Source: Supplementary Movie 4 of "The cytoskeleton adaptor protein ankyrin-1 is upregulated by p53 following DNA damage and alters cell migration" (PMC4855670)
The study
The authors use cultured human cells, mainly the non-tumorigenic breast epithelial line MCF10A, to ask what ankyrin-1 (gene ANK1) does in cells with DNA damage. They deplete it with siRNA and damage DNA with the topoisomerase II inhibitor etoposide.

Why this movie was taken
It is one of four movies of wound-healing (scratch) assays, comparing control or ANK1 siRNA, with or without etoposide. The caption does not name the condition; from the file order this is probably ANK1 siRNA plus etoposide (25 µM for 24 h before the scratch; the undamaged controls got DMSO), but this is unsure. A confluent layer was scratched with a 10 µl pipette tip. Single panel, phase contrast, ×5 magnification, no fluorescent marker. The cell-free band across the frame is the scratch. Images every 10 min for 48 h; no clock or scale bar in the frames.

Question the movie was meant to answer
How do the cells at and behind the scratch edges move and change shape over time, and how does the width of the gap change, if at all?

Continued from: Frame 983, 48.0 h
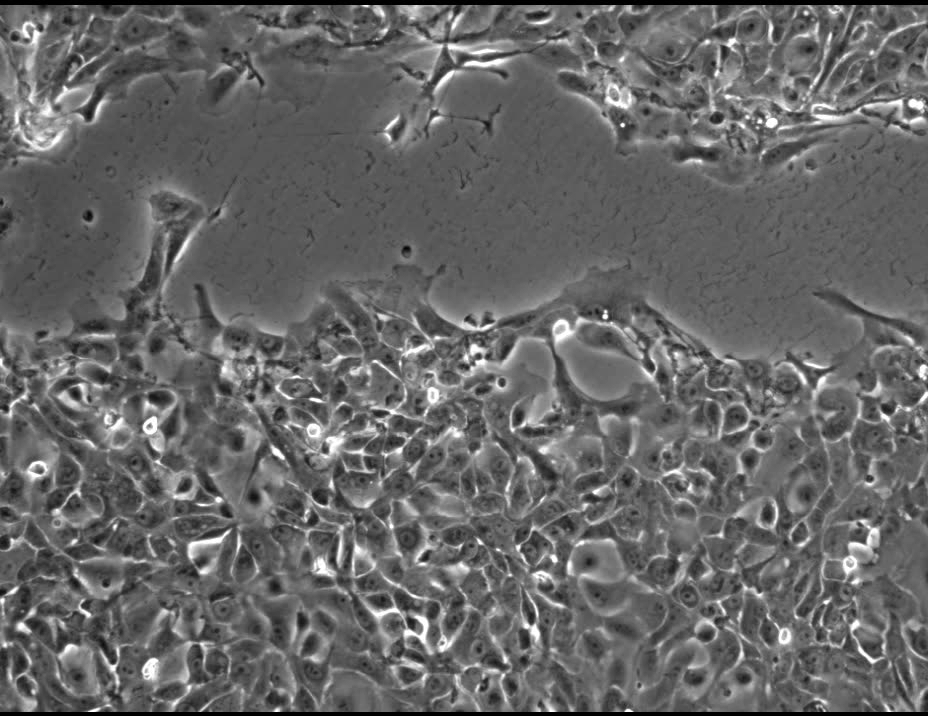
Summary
A scratch leaves an epithelial sheet with free edges. Cells there protrude, probably through Rac-driven actin, and must grip the substrate and pull attached neighbours forward. Here the first steps work, but the last is unreliable. Lamellae pass the torn rim by 6 h, and cell bodies follow at 16-16.8 h, the fastest closure in the movie; the edge then stalls until 20.8 h. From 21-26 h the lower sheet parts behind its own margin, opening two holes; one is covered by about 31 h, while the central one persists, bridged by cells. No clean division appears in the first 14 h, when one rounded cell lobes and re-forms as a single body (3.5-9 h). A likely division follows at 14.2 h, a convincing one at the rim at 19.8 h, and from 22 h divisions are frequent, including one in mid-gap at 36.4-36.9 h, alongside probable deaths. Single cells reach far into the gap (33.5 h), but their tethers break or recoil, and an upper lamella withdraws into an arch at 41.3-41.8 h. Contractility probably outpaces patchy adhesion and cohesion, so local advances are rarely shared. At 48 h the cells are still active, but the wound is open.

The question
Edge cells change from a crumpled rim (0.0 h) into flat lamellae, spindles and tethered explorers (23.9, 33.5 h), with repeated retraction. Cells behind them elongate, exchange neighbours, separate and divide. The open area falls by roughly a quarter over 48 h, most of it by 35 h, and locally from almost nothing to over a third. Single-cell chains across the gap (40.7 h) do not close it. The companion movies differ sharply: in movies 1 and 2 small, tightly packed cells close the wound by about 16 and 20 h, while in movie 3, with broader cells like these, roughly nine-tenths of the gap fills by 48 h. If the file order gives the conditions, damage slows closure and damaged cells lacking ankyrin-1 close least. The movies do not state their conditions, and there is one field of each, so this remains probable, not shown.

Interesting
Holes open inside the sheet (21-25.5 h). Tension may part weakened junctions or matrix contacts, although dying cells could seed them. Similar holes, arches and tethers appear in movie 3, so they probably belong to broad, possibly damaged cells rather than to this condition alone; what differs here is the failure to close. The opening is certain, the cause moderately likely. Imaging E-cadherin, paxillin and a caspase reporter, with mild myosin inhibition, would separate these.

Divisions are delayed. Cells in movies 1 and 2 divide repeatedly in the first 12 h, whereas the same search finds no clean division before 14 h here or in movie 3, where cells also divide later. That fits a checkpoint arrest in both, followed by recovery or escape; arrest after damage can be reversible unless the damage is excessive [PMC5007458]. The delay is fairly secure, its cause probable. FUCCI and 53BP1 reporters, with daughter tracking, would test it.

The bare band's dark marks keep their positions for 48 h, so they are fixed to the surface: stuck remnants or scored substrate. Scratching can damage the matrix [PMC12731330], which might make adhesion patchy and explain the tethers that recoil, though cells do spread there and the other scratches were made the same way. This is speculative. Closing a barrier-insert gap, made without scraping, or recoating the scratch with fibronectin or laminin, would test whether advance improves.

